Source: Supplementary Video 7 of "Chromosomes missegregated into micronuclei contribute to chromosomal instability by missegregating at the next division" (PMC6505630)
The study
The authors induce micronuclei containing whole chromosomes in PtK1 cells by a 3 h STLC treatment and washout, then film the cells at the next mitosis, about a day later.

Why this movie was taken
To follow the chromosome from the micronucleus separately from the others. The cell stably expresses histone H2B tagged with photoactivatable GFP. The micronucleus was illuminated in late prophase so that its chromatin fluoresces. The long exposures needed can partly activate the remaining chromatin, so dimmer signal may come from other chromosomes. Left: phase contrast. Middle: GFP fluorescence. Right: overlay, phase contrast red and GFP green. 60x/1.4 NA objective. The printed clock runs from 0 to 46 min over 24 frames (about 2 min per frame on average); the legend states 3 min intervals. Scale bar probably 10 µm, as in the related figure.

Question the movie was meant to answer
How does the marked chromatin behave relative to the other chromosomes during division, and where is it afterwards?

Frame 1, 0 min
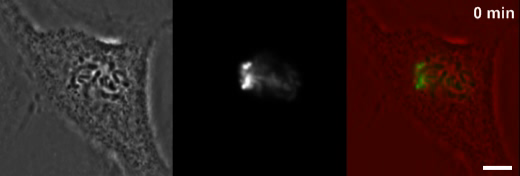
This PtK1 cell, a rat kangaroo kidney cell, is entering mitosis with a chromosome that spent the previous interphase in its own micronucleus. PtK1 cells have few, large chromosomes and stay fairly flat as they divide, so individual chromosomes can be followed in phase contrast. STLC blocks the kinesin Eg5 and collapses the spindle to a monopole. After washout, bipolar spindles re-form with many faulty kinetochore attachments, and a chromosome left lagging at anaphase can build a separate nuclear envelope. In an ordinary mitosis, kinetochores capture spindle microtubules, chromosomes move to the equator, and sister chromatids separate to opposite poles. The experiment asks whether the micronuclear chromosome can do the same, and whether it ends in a main nucleus or a micronucleus again.

The cell is now in late prophase or early prometaphase: its chromosomes are condensed into separate dark threads, with no clear nuclear boundary around them and no metaphase plate. Activated H2B-GFP is concentrated in two connected patches at one edge of the chromosome group, so the marked chromatin lies at its periphery. The patches may be parts of one chromosome or more than one. Fainter signal across the neighbouring threads is probably partial activation of the main chromosomes.

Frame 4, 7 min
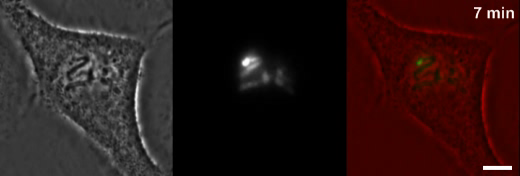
The cell is in prometaphase: spindle microtubules are probably now pulling and pushing on the chromosomes, which no longer lie as a loose tangle. By 4 min they have sorted into two loose sets, and by 7 min several long arms in one set lie nearly parallel, with shorter profiles across a narrow gap. This is too early and too uneven to read as sister separation; more likely kinetochores have begun to attach, but no single plate has formed. The spindle itself is unlabelled, so its axis is uncertain.

The marked chromatin changes shape but stays at the outer edge of its set. Its two patches shift and tighten, and by 7 min only one compact bright body remains, beside dimmer arms. The second patch may have joined it, turned end-on or left the focal plane. The other chromosomes are now resolved as separate arms but stay at roughly a fifth to a quarter of the peak signal throughout, so they have sorted or come into focus rather than clearly gained activated H2B-GFP. Congression of the marked chromatin is not yet evident.

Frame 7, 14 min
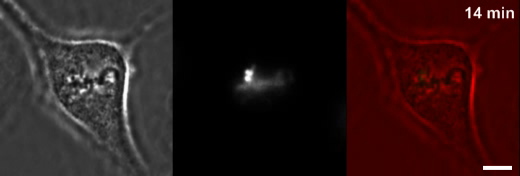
The main chromosomes are congressing: between 7 and 14 min the two loose sets merge into one narrow band across the cell, an early metaphase plate. Kinetochore microtubules and chromokinesins are probably bringing them to the spindle equator. The spindle axis therefore probably runs across this band, so the earlier two sets lay side by side along the future plate, which supports the view that they were not separating sisters. Alignment is incomplete, as one long chromosome or arm still arches out near the far end. The cell margins also draw inward, the modest rounding of a mitotic PtK1 cell.

The marked chromatin lags slightly. At 10 and 12 min it is a short rod with a thin tail, on the poleward side of the forming band. By 14 min it is two compact lobes, the nearer one touching the plate. This suggests it is being drawn in, probably through some kinetochore attachment, but it is not yet aligned. The lobes could be sister chromatids, folded arms or two chromosomes.

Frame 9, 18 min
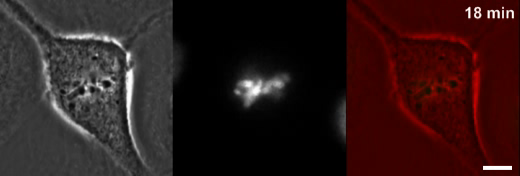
The cell has moved into late prometaphase or metaphase. By 18 min the chromosomes form a single, slightly tilted row of compact bodies across the cell, and the arm that arched out at the far end no longer projects by 17 min. Balanced pulling by sister kinetochores toward opposite poles probably holds this row at the equator, while large PtK1 arms can trail off it. A focal shift may also contribute, since threads now appear as dots.

The brightest chromatin joins the plate between 14 and 17 min. The two lobes on its poleward side give way to an elongated body within the band, with a smaller bright spot at the plate's outer end and a fainter arm toward the opposite pole. This suggests that the micronuclear chromosome can congress, though late, presumably through working kinetochores. Its identity is less secure by 18 min: the other chromosomes are nearly as bright. Either they have been activated further by the long exposures, or the marked body has spread or left best focus; neighbouring nuclei now also appear. Sister separation is not evident.

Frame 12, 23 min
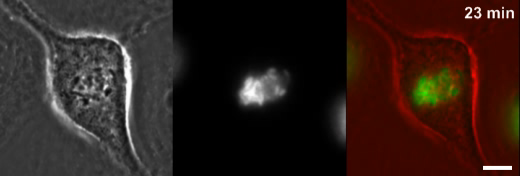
The sister chromatids are probably starting to separate: the cell appears to enter anaphase between 22 and 23 min. At 20 and 22 min the chromosomes still form a narrow band, with arms loosening along it. By 23 min the chromatin has broadened along the presumed spindle axis, and phase contrast shows dark profiles spread to both sides of a lighter middle. This abrupt change fits separase cutting cohesin once the APC/C is active, after which kinetochore microtubules pull the sisters apart. A tilt of the plate could also widen it, so the next frames must confirm this.

The brightest chromatin stays at one end of the plate. It is a compact mass at 22 min, then spreads toward both poles by 23 min as bright strands with no clear gap. In the dimmer half, brighter clumps flank a fainter centre. The strands could be long PtK1 arms still disengaging, or chromatids lagging through faulty attachment. Several bright strands suggest that more than the micronuclear chromosome is now fluorescent.

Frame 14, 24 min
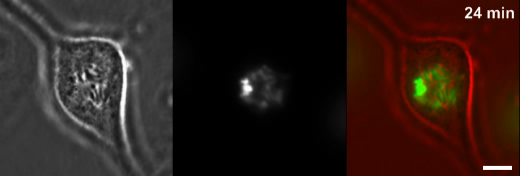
The sister chromatids are now moving apart, which supports anaphase onset at about 23 min. Their arms first line up along the spindle axis, and by 24 min phase contrast shows two groups of dark arms with a lighter space between them. The H2B-GFP signal likewise forms two dim, uneven arcs around a darker middle. Shortening kinetochore microtubules probably draw the centromeres poleward, while the long PtK1 arms trail behind.

The brightest chromatin has not clearly divided with them. It first forms a short bar along the spindle axis with brighter ends, perhaps sisters starting to part, but by 24 min it is a compact, lobed body at the edge of the equatorial zone, between the two groups. It may be lagging through merotelic attachment (one kinetochore held from both poles) or delayed sister separation; overlapping chromatids or a focal shift could look similar. It goes from about 2 to about 4.5 times as bright as the main chromosomes, which fits chromatin packing or overlapping more tightly, or returning to best focus. That renewed contrast makes this body a better candidate for the micronuclear chromatin.

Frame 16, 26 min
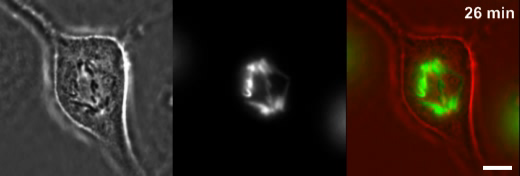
The sister chromatids are moving steadily toward opposite poles, confirming anaphase. If the scale bar is 10 µm, the two groups go from roughly 10 to 14 µm apart in 2 min, a pace that fits kinetochore microtubules shortening while the spindle elongates. Thin H2B-GFP threads still span the gap on the side away from the bright body. The outermost has two straight limbs meeting in a corner near the equator, so it is probably a pair of long PtK1 arms whose tips have yet to part; the inner one could be trailing arms or a chromatin bridge.

The brightest chromatin is lagging and starts to open out. It is a compact oval between the groups at 25 min; by 26 min it is a narrower strand along the spindle axis, only slightly longer (about 5.5 to 6.5 µm), with one end in line with the nearer group and the other hooked back short of the opposite set. Unfolding along the axis fits opposing pulls on a merotelic kinetochore or two sisters beginning to part; the hook may be a bent centromere region or a slack arm. Its brightness relative to the main chromosomes falls about twofold, as expected if packed chromatin spreads out, though a focus change could contribute.

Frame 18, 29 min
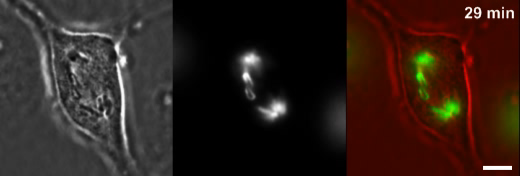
The marked chromatin has opened into what are probably its two sister chromatids, which point toward opposite poles but lag well behind the rest. It resolves into two hairpins: a brighter one with its bend toward the nearer chromosome group, and a fainter loop with its bend toward the other. By 29 min their ends barely meet. Each bend is probably a centromere under poleward pull with its arms trailing, which would make the hook seen at 26 min the second chromatid's leading bend. Two parted hairpins argue against a single chromatid stretched between the poles, but either sister could still be held back by merotelic attachment. The fainter loop may be less compact or out of focus, and two separate chromosomes remain possible.

The bends move from about 7 to 8 µm apart between 27 and 29 min, while the main groups go from roughly 17 to 19 µm. The brighter bend trails its group by about 6 µm; the fainter one lies only 2–3 µm beyond the midplane and about 9 µm behind its group, so neither has been delivered to a pole. The threads across the gap fade by 27 min and are gone by 29 min, which suggests trailing arms that finished separating rather than a lasting bridge.

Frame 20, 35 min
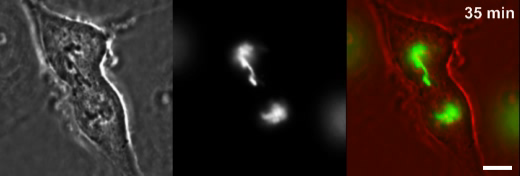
The cell is now starting cytokinesis. Its cortex dents inward on one side by 32 min and on both sides by 35 min, about 12 min after anaphase onset. Signals from the central spindle and astral microtubules probably activate RhoA at the equator, so that actin and myosin II contract there. The main groups still separate, from roughly 19 to 24 µm, probably by spindle elongation, and their trailing arms draw in.

The two marked chromatids now shift together toward the same pole. Their bends stay about 8 µm apart, but between 29 and 32 min the brighter one advances with its group and the fainter loop, which had lain 2–3 µm beyond the midplane, falls back to within 1 µm of it. By 35 min the brighter hairpin reaches the edge of its group, and a narrow strand runs from it to a compact body, probably the refolded loop, at about the midplane. The opposite group has moved away from that body. The second chromatid may have lost effective poleward pull, or be towed by tangled arms or by merotelic attachment to the nearer pole. If it stays on this side of the furrow, one daughter could receive both chromatids.

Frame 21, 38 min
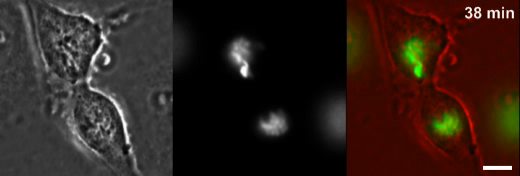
The cell is dividing rapidly, and the marked chromatin is being swept or drawn into one daughter. The actomyosin ring, presumably tightening at the equator, narrows the waist to about half its 35 min width or less, while the main chromosome groups go from roughly 24 to 28 µm apart, probably through continued spindle elongation and the daughters pulling apart.

The compact body that lay near the furrow plane retreats 4–5 µm and now sits just inside the daughter that holds the brighter hairpin. The narrow strand tethering it becomes short and bent, and no bright chromatin spans the waist. Recoil of stretched arms, late microtubule pulling or displacement by the furrow could each explain this. If the two bodies are sister chromatids, this daughter has probably received both, although they had parted at the equator: a 2:0 segregation error.

The main groups spread and look dimmer and softer, perhaps early decondensation, though focus or display scaling could contribute to the dimming. Whether the body will join the main nucleus is still open.

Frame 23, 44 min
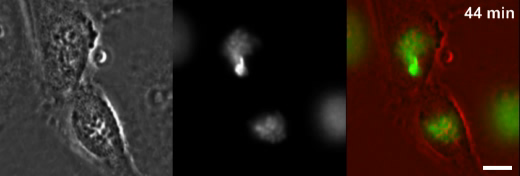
Both daughters are leaving mitosis, and their main chromosomes are probably decondensing into interphase chromatin. The H2B-GFP mass in the second daughter spreads from about 37 to 46 µm² and the masses lose distinct arms, which display scaling cannot cause; this strengthens the early decondensation suggested at 38 min. They also dim, but that is weaker evidence, because the neighbouring nuclei are still gaining signal. The main groups separate more slowly, from about 28 to 30 µm. The daughters are also flattening, with thin cytoplasm spreading into the notch beside the waist. Final abscission cannot be judged.

The marked chromatin stays in the same daughter, on the side facing its sister. At 40 min a second bright streak, probably the first chromatid, still lies beside the compact body at the edge of the main mass, but by 44 min it has blended in and two chromatids can no longer be told apart. The bent strand shortens into a tapered tail, while the compact body moves little. No comparably bright chromatin appears in the other daughter, which fits both sisters going to one cell. The body remains compact, perhaps because its chromatin is decondensing later. The tail seems to touch the main mass, so a shared nucleus, a bulge or new micronuclei all remain possible; the nuclear envelope is not labelled.

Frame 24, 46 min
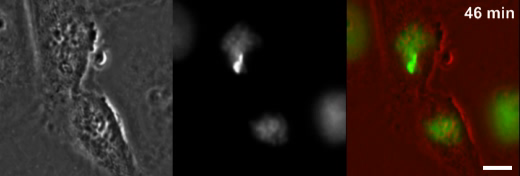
The daughters continue to leave mitosis, probably re-forming adhesions as cortical tension falls. The phase halo thins around the second daughter, nearly disappearing along one margin while the opposite margin keeps a bright edge, so flattening and spreading are under way but incomplete. Its H2B-GFP mass loses its last distinct clump and becomes more even, consistent with continuing decondensation, although a small focus change could also soften it. The main groups hardly move, so poleward transport is essentially over.

The marked chromatin stays in the first daughter. It narrows, its bright area falling from about 19 to 14 µm², into a compact lobe continuous with a slim rod, and shifts perhaps 1 µm toward the main mass, too little to show active transport. It is still much more compact than its neighbours, and the rod's end overlaps the main chromatin.

Overall, this chromatin joined the plate late, lagged in anaphase as two apparent sisters and ended in one daughter with no equally bright partner in the other, which favours co-segregation of both sisters. The frames end without an envelope marker to show whether it enters the main nucleus or forms one or two new micronuclei.

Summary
In mitosis, kinetochore microtubules align chromosomes at the equator, and sister chromatids then part before the cell is cleaved between them. Here the main PtK1 chromosomes did this normally: condensed and unaligned at 0 min, in a plate by 18 min, separating from about 23 min. Their groups moved from roughly 10 to 30 µm apart, assuming a 10 µm bar. A furrow formed at 32–35 min, and both chromatin masses spread and softened from 38 min as the cell left mitosis.

The marked chromatin, probably from the micronucleus, began at the edge of the chromosome group and joined the plate late, at 14–17 min. It lagged from 24 min and opened into two hairpins, probably parted sisters, by 27–29 min. The farther one got only 2–3 µm past the midplane; from 29 min it fell back while the other advanced, so both shifted toward one pole. At 35 min a strand ended in a compact body near the furrow plane; by 38 min it had retreated into that daughter. It stayed there, compact, to 46 min. Faulty attachment probably caused the lag, with late release of the arms a possible contributor; spindle and kinetochores are unlabelled.

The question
The movie answers largely, but not fully. The marked chromatin condenses with the others and reaches the plate late (14–18 min), but lags in anaphase (24–29 min) while the main chromosomes separate. It ends in one daughter, beside and overlapping the main chromatin on the side facing the sister cell (38–46 min). The other daughter has no equally bright chromatin, which favours co-segregation of both sisters. The authors' legend for Video 7 reads it the same way and adds that the sisters form two micronuclei. In their control with the whole nucleus photoactivated, the chromosomes divide without a laggard, so the photoactivation itself is unlikely to be the cause.

Three things limit this. Other chromosomes also fluoresce, so identity is insecure around 18–23 min; two chromatids cannot be counted at the end; and without an envelope marker, the last frame alone cannot distinguish inclusion in the main nucleus from a bulge or new micronuclei.

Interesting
First, the marked chromatin stays compact at 46 min while the main masses spread. Aurora B activity near the midzone, which is thought to hold back nuclear envelope assembly on late chromatids [PMC10040841], or damage or incomplete replication from its time in the micronucleus, could delay its decondensation. The difference is fairly clear, the cause a guess. Aurora B inhibition in late anaphase, with lamin and BAF markers and replication labelling, would test it.

Second, anaphase starts only about 6–9 min after this chromatin joins the plate, and it then lags. The checkpoint may have been satisfied by merotelic attachments, which it detects poorly. Or the kinetochore may have signalled weakly: in human RPE-1 cells, misaligned micronuclear chromatids carry little Mad1, Aurora B or CENP-A [PMC6051344]. Confidence is moderate; Mad1 imaging with labelled kinetochores and microtubules would test it.

Third, two hairpins part by 29 min, yet the farther one then follows its sister back, and its compact body retreats 4–5 µm between 35 and 38 min as the furrow narrows. Entangled or still cohesive arms might have tethered the pair and recoiled. Confidence is low, since microtubule pulling or furrow displacement could do the same. Laser cutting of the strand, or imaging PICH and centromeres, would help separate these.

